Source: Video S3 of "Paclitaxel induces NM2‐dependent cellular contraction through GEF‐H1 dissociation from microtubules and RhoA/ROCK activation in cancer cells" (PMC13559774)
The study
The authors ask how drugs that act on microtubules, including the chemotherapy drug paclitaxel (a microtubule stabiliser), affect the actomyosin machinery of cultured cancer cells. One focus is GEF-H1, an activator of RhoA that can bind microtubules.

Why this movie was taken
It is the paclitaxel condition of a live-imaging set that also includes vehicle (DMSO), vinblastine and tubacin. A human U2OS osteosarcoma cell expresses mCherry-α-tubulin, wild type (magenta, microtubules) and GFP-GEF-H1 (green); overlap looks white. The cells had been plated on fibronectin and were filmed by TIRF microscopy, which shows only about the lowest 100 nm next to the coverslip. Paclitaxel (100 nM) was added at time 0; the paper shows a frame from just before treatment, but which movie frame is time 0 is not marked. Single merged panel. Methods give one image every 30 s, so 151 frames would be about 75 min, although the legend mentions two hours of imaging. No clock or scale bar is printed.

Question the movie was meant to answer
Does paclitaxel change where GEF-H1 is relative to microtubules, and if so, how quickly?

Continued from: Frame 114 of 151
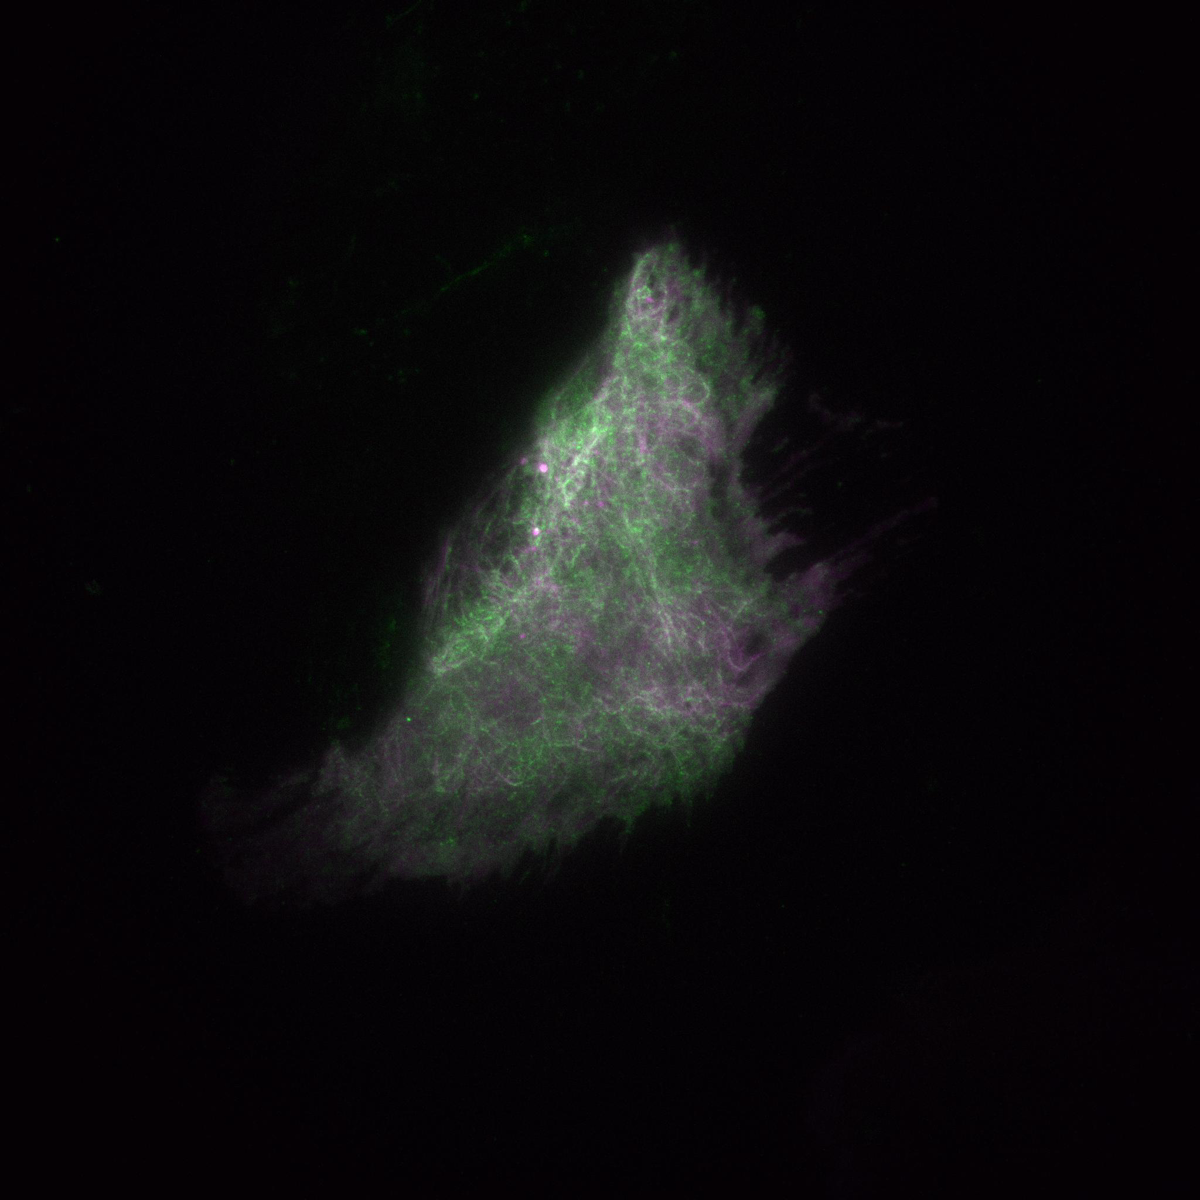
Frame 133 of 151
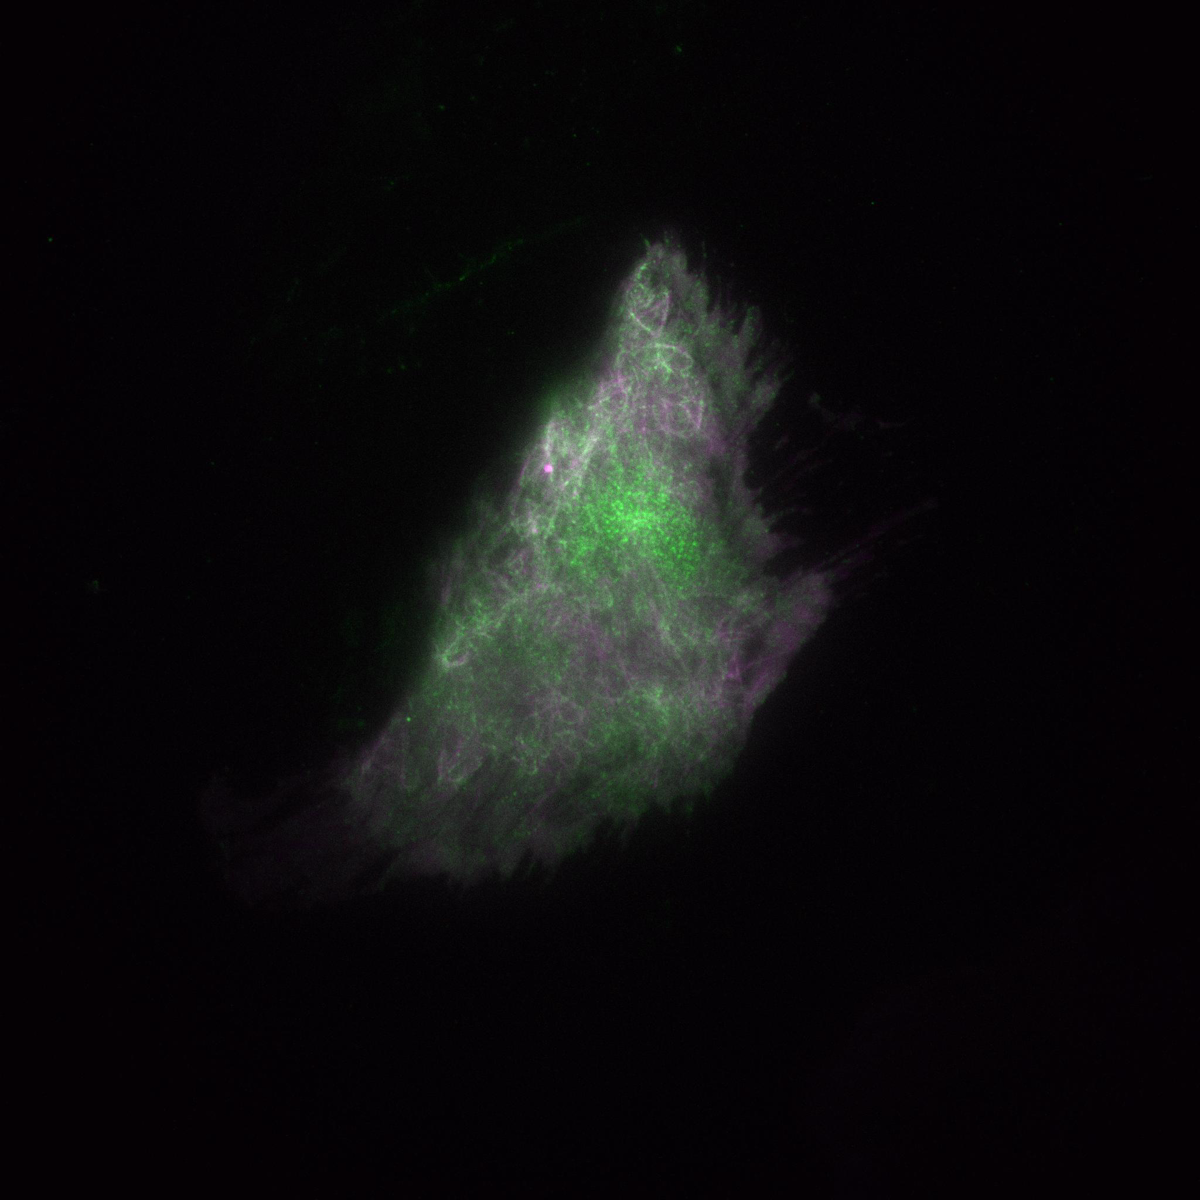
GEF-H1 is again being recruited to the basal cortex, about 52 recorded minutes after paclitaxel, though over somewhat less of it at a time than in the first strong pulses. Grainy GEF-H1 fills the tail base (115), the narrow end (116), the body (118), the centre (119) and then the tail base and narrow end (120). After a quiet frame 121 it moves through the narrow end (122), the centre (123, 125), the tailward body (126) and the body near the broad lateral edge (127). That last site fires again at 130 with the narrow end, the tail base and centre at 131, and by now only an intense patch in the centre remains. Centre-then-narrow-end order recurs at 119-120. A smaller free pool, stronger inhibition or less responsive cortex could reduce the pulses; background and bleaching might add a little.

Microtubules persist as the patches come and go. As GEF-H1 clears from the narrow end, looped bundles stand out there, some still GEF-H1-coated, so release remains partial.

Most of the tail has dimmed out of the TIRF layer, and basal contact is now about 17% below the start. The body itself has not rounded up, so any contraction is slow and acts at the weakly attached ends.

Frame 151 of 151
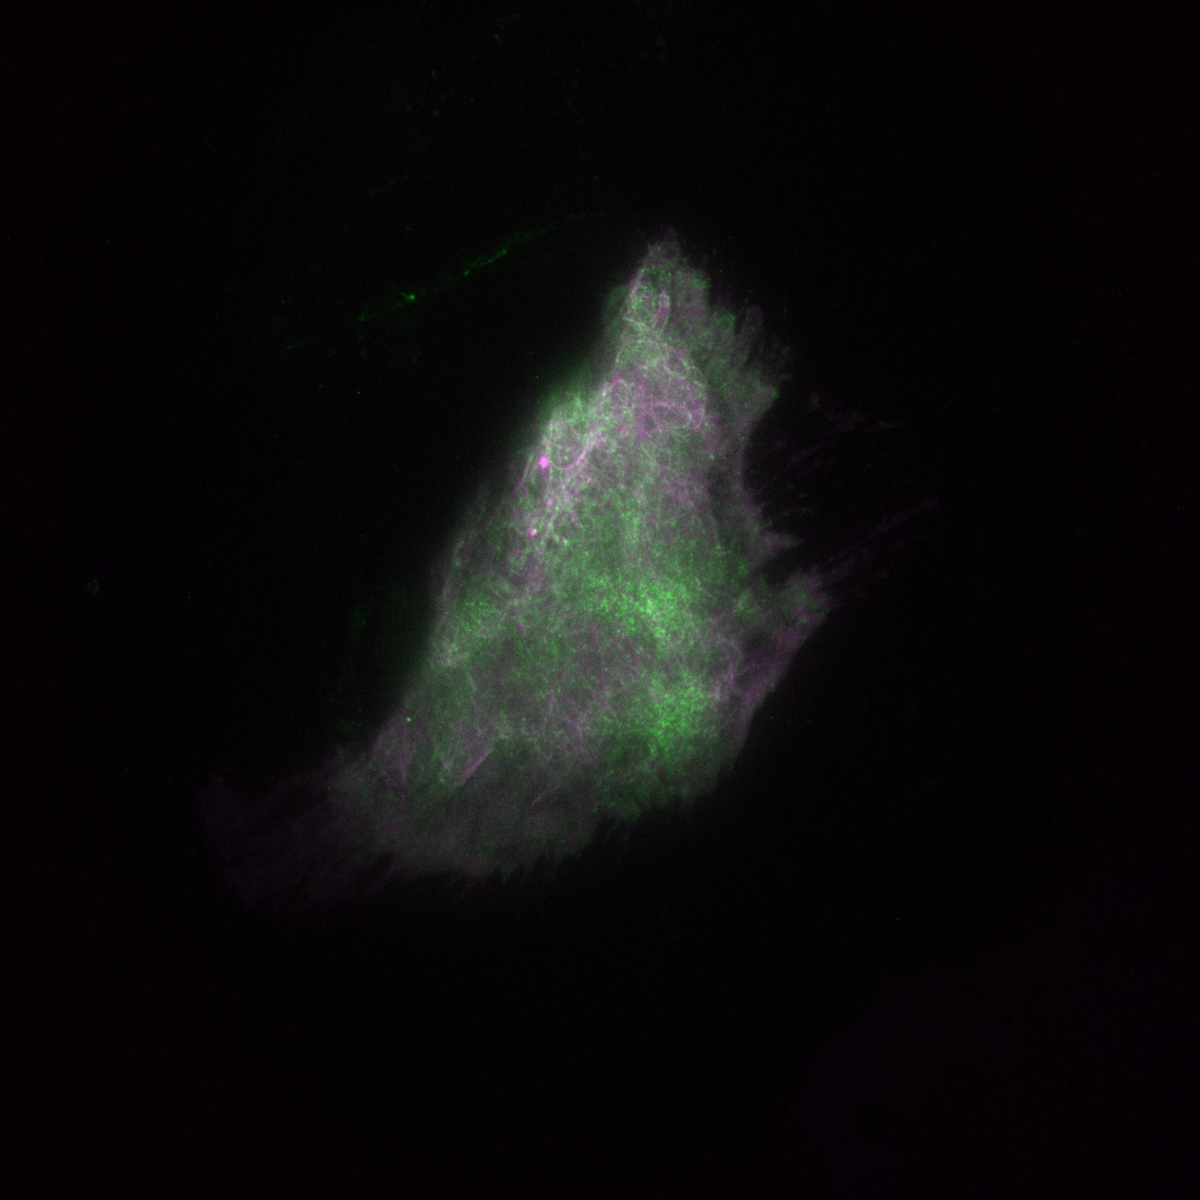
GEF-H1 is still cycling between mobile and cortical pools about an hour after paclitaxel, so the excitable behaviour lasts to the end of the movie, although the patches cover less of the base than in its first strong minutes. As the central patch fades, the narrow end and tailward body fill (134), then the body near the broad lateral edge (135) and the tail-base margin (136). After a quiet minute GEF-H1 returns to the body and centre (139), the narrow end and lateral body (140), the centre (141) and the tail base (143). An arc joins the centre to the lateral body at 148, the tailward body fills at 150, and two patches remain on the lateral side now.

Looped microtubules below the narrow end are relatively tubulin-rich and GEF-H1-poor, while others along the margin opposite the lateral edge stay coated. Overall, GEF-H1 contrast along tubulin is about a fifth below its starting value, so loss from persisting lattice is real but partial. Compact tubulin-channel spots that persist along that margin carry little GEF-H1; they may be lysosomes holding mCherry rather than polymer.

Redistribution began within about three recorded minutes of the drug, amplifying weak patches seen beforehand; the vehicle cell of this set showed neither pulses nor loss of decoration. Basal contact ends about 17% smaller, through lateral-edge and tail retraction or lifting rather than rounding.

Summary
Microtubules in this U2OS cell hold a GEF-H1 reservoir: at the start GEF-H1 coats filaments through the narrow end, body and tail, and the basal cortex recruits it only in occasional brief patches (frames 17, 19, 21). In other work, lattice binding restrains GEF-H1, and taxanes release it from intact microtubules and activate RhoA [PMC13751295]. The PTXL label appears at frame 30, and the array jumps between frames 30 and 31, so unrecorded time probably surrounds drug addition and later times are minimum values. Within about 3 recorded minutes (frames 36 and 37) grainy GEF-H1 patches appear at the base; by 8 minutes (frame 46) they are very large, and they clear within 30 seconds while microtubules persist. Patches then recur almost every frame until the end, about an hour on, covering on average about 7% of the base at first and about 3% late. For the first 25 minutes the tail base fires about once a minute, later irregularly. An excitable Rho–GEF-H1 loop fed by mobile GEF-H1 probably drives this. Microtubules slowly loop and bundle. The cell does not round up, but basal contact shrinks by about 17%, as the lateral edge recedes to thin strands soon after the drug and the tail fades late; slow local retraction or lifting is likely.

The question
Yes, partly and quickly. GEF-H1 shifts from mainly tracing microtubules (frames 1 and 32) to also occupying non-filamentous basal patches, from about 3 recorded minutes after the label (frame 36) and strongly by 8 (frame 46). Away from patches, GEF-H1 contrast along tubulin falls by about an eighth in the first minutes and a fifth by the end. Tubulin does not surge with the patches and filaments remain, so depolymerisation is not needed. The shift is reversible locally: frame 47 shows coated filaments where patches had just been. The vehicle cell of this set shows no such pulses and constant decoration, and the vinblastine cell starts similar pulses after its drug. Weak pulses before paclitaxel mean the drug amplifies an existing behaviour. It remains one cell per condition, the delay is uncertain because of the break in filming, and RhoA is not measured.

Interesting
1. GEF-H1 pulses seem to travel: the narrow end tends to fire one frame after the centre throughout the movie (46–47, 97–98, 112–113). In U2OS cells, raising free GEF-H1 turns small Rho pulses into large ones and then waves [PMC7710677]. I am confident of the pulses and this order, less so of the mechanism, and 30-second sampling may disguise the rhythm. Image every 2–5 seconds with a RhoA-GTP sensor and myosin marker, then inhibit ROCK or use GEF-inactive GEF-H1.

2. Release is partial: coated microtubules remain along the margin opposite the lateral edge, while those below the narrow end are GEF-H1-poor, though that zone was already relatively poor before the drug. Uneven paclitaxel occupancy or lattice expansion may explain it; acetylation is less likely as the cause, because taxane release of GEF-H1 was independent of tubulin modifications [PMC13751295]. I am moderately sure of the overall loss, unsure of the regional cause. Measure the per-filament GEF-H1/tubulin ratio with a fluorescent taxane, and compare a stabiliser that does not expand the lattice.

3. The lateral edge recedes to strands by frame 46, and the tail fades after about frame 100. This could be contraction overcoming adhesion, or lifting out of the TIRF layer. Edge withdrawal became clear around drug addition, and the vehicle cell also loses 5–9% of its contact, so attribution is weak. Combine widefield imaging, an adhesion marker and traction force microscopy, with vehicle and ROCK inhibition.

